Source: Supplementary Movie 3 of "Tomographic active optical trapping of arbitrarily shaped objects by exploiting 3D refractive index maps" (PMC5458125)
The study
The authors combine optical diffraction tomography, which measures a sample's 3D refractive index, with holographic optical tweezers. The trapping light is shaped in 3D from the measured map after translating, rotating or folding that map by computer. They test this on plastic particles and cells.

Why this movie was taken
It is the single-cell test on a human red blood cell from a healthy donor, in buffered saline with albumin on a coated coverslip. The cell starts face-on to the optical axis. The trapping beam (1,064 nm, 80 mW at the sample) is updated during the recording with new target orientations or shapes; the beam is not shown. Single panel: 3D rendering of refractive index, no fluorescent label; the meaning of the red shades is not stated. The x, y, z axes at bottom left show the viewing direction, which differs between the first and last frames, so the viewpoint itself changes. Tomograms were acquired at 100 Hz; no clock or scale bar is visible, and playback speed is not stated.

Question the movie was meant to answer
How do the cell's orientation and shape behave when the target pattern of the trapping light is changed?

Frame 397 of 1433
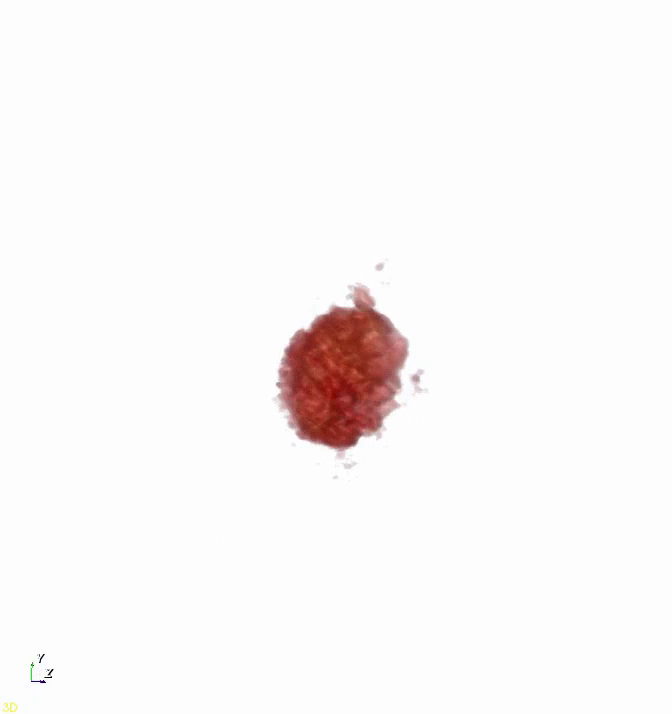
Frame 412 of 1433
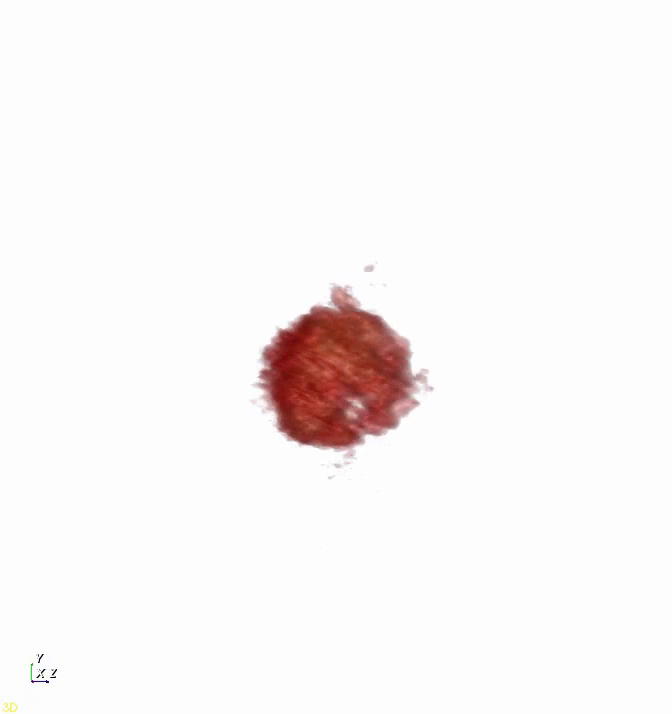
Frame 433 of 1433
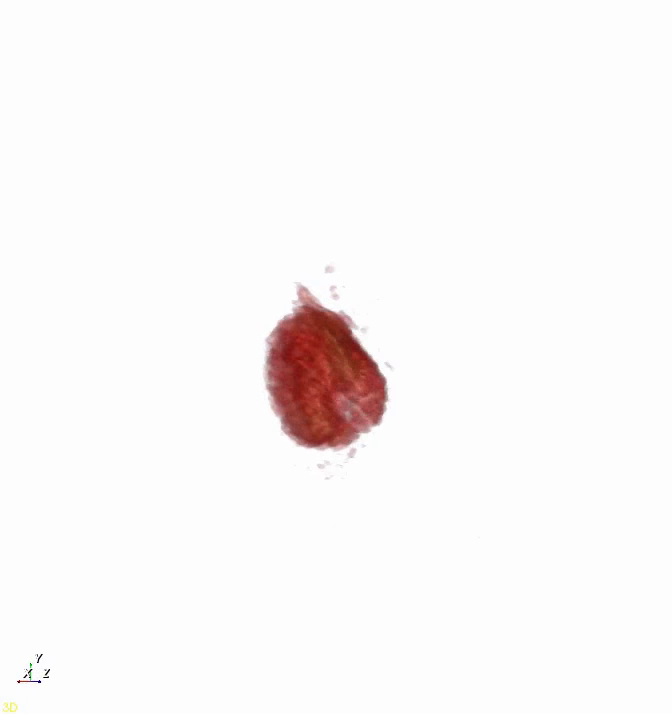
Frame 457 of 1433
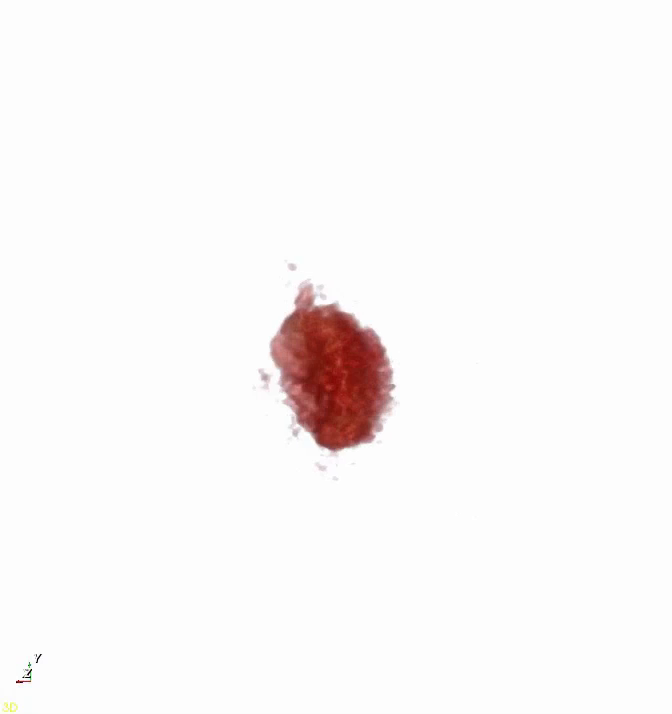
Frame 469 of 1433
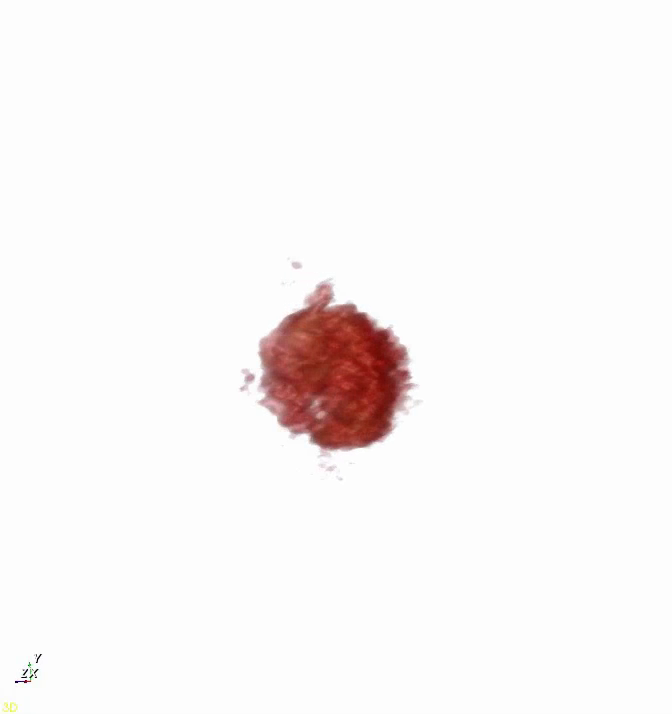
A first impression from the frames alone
The final hollow may be the earlier pale gap, carried round with the cell and enlarged at the fold. Seen: the gap is on the +z side and low on y before the turns about z. After them the larger hollow is still on +z but now above mid-height. Following from geometry: a turn about z of roughly 170° in total (about 80° plus 90°, as measured in the notes) keeps z and nearly reverses y, so a feature fixed to the cell should move from low y to high y on the same +z side, as observed. An artefact fixed in the laboratory frame should have stayed low on y. Inference: the notes treated the two features separately, but they may be one body-fixed thin place, perhaps the dimple or an early crease, that became the fold site when the folded target was applied. The membrane may then have yielded where it was already thin or bent, not only where the light was shaped. Bending changed the shape between the two tours, so the match is approximate.

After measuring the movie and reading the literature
Trapped red cell's pale gap before and after folding
In one laser-held red blood cell, a small pale spot and the larger hollow seen after folding lie in the same quarter of the cell, but the hollow opened at a new place nearer the edge, so whether the cell folded at an existing weak spot is not shown.

What could not be tested comes first. The movie has one cell, one fold along one axis and one apparent tomogram per stage, with every later turn about z. It cannot show that the membrane yielded at a pre-existing weak place, nor separate a feature of the cell from a bias along z.

What is seen: the cell was stood on edge, turned a quarter, folded and turned again. Before the turns a small pale gap shows from both faces, low on y and toward +z (11 of 19 frames; the detector took a flake in the other 8). At the end a larger hollow lies above mid-height, again toward +z (20 of 20 frames). The turns have the same sense and sum to about 180°. The observation is therefore sound.

Is it one place? The middle tours never show the face of the disc, so I back-projected the camera tours into rough thickness maps and repeated them with half the frames, shifted angles and outlines only. Tour 1 places the gap firmly with optical density. Tour 2, after the first turn, is shallow and broad: 6 of 7 density maps put the minimum in the expected quadrant, but outlines put it near the centre. The published slice there has a small pale spot on the expected side. The carry-over through the first turn is thus suggested, not established.

Across the fold, two things happen. The old spot remains thin (0.53 and 0.70 of average, against 1.16 for its mirror), which favours the first reader. But the deepest thinning appears at a new site near the rim, which was 0.88 and 0.93 before the fold and 0.47 and 0.37 after it. The published V is near the midline, where the target hinges the disc. I read the hollow as mainly the neck made by the target, opening beside an older thin zone. This cause is inferred.

Other cells help little. One unfolded cell in Movie 4 is also thin toward +z, but the Movie 6 cell opens toward -z before folding, so no general bias is shown. Ten illumination directions with direct Fourier inversion leave room for distortion of edge-on discs.

The authors plot these features without comment in the passages read. The review figure of the folding steps has no face view, and a referee doubted the folding. The closest opened work beyond the source, PMC9222013, concerns resting shapes. The remaining novelty is a suggested link in one cell. Raw tomograms and a fold along another axis would decide it.

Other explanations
1. One body-fixed thin zone, enlarged at the fold (first reader): about 30 %. For: same quadrant in tours 1, 3 and 4; old spot still thin afterwards. Against: the thinnest point moves about 0.4 R to the rim between tours 2 and 3, and tour 2, the needed link, is shallow (spot 0.72, centre 0.77, mirror 0.85) and fails with outlines (0 of 7). Both features are on +z, so agreement within 31° has about a one-in-three chance (inference).
2. Reconstruction or trapping artefact as the main cause: about 15 %. For: 10 illumination directions and direct Fourier inversion, ragged z edges, +z thinning in one other cell. Against: tours 3 and 4 agree in body coordinates across a 90° turn, unlike a feature fixed in the laboratory.
3. Unrelated transient dents in single tomograms: about 5 %. For: one tomogram per stage. Against: tours 3 and 4 agree.

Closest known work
PMC5458125 (opened), nearest: same cell and data. Same: slices show both features. Different: it draws no link between them. PMC9222013 (opened in part): dimple thickness in resting red cells, with non-uniform rim thickness among its keywords; no trapping, turning or folding. PMC9867239, PMC10368044, PMC8468094 (search openings only): trapping models, tilt control, and indentation by a bead; no dimple tracking through a fold seen there. Left as new: only the suggested link between an earlier thin zone and the hollow in one cell. Shape memory of dimple and rim is a lead from memory; a check did not find that paper.

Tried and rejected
Direct tracking in the middle tours: impossible, because the disc normal is the camera's turning axis; back-projection was used instead. My earlier claim that the thinnest point stays put over the first turn: weakened, since tour 2 does not localise it. My earlier claim that the old spot fills in after folding: not upheld by the maps. Outline-only maps miss the tour 1 gap (1 of 7 at the spot), so their negative in tour 2 is weak evidence. Fixed-threshold detector: 8 of 19 false hits on a flake in tour 1. Colour as absolute thickness: rejected, it saturates and shading changes with view. Body-fixed versus laboratory-fixed position along z: cannot be separated, all turns are about z.

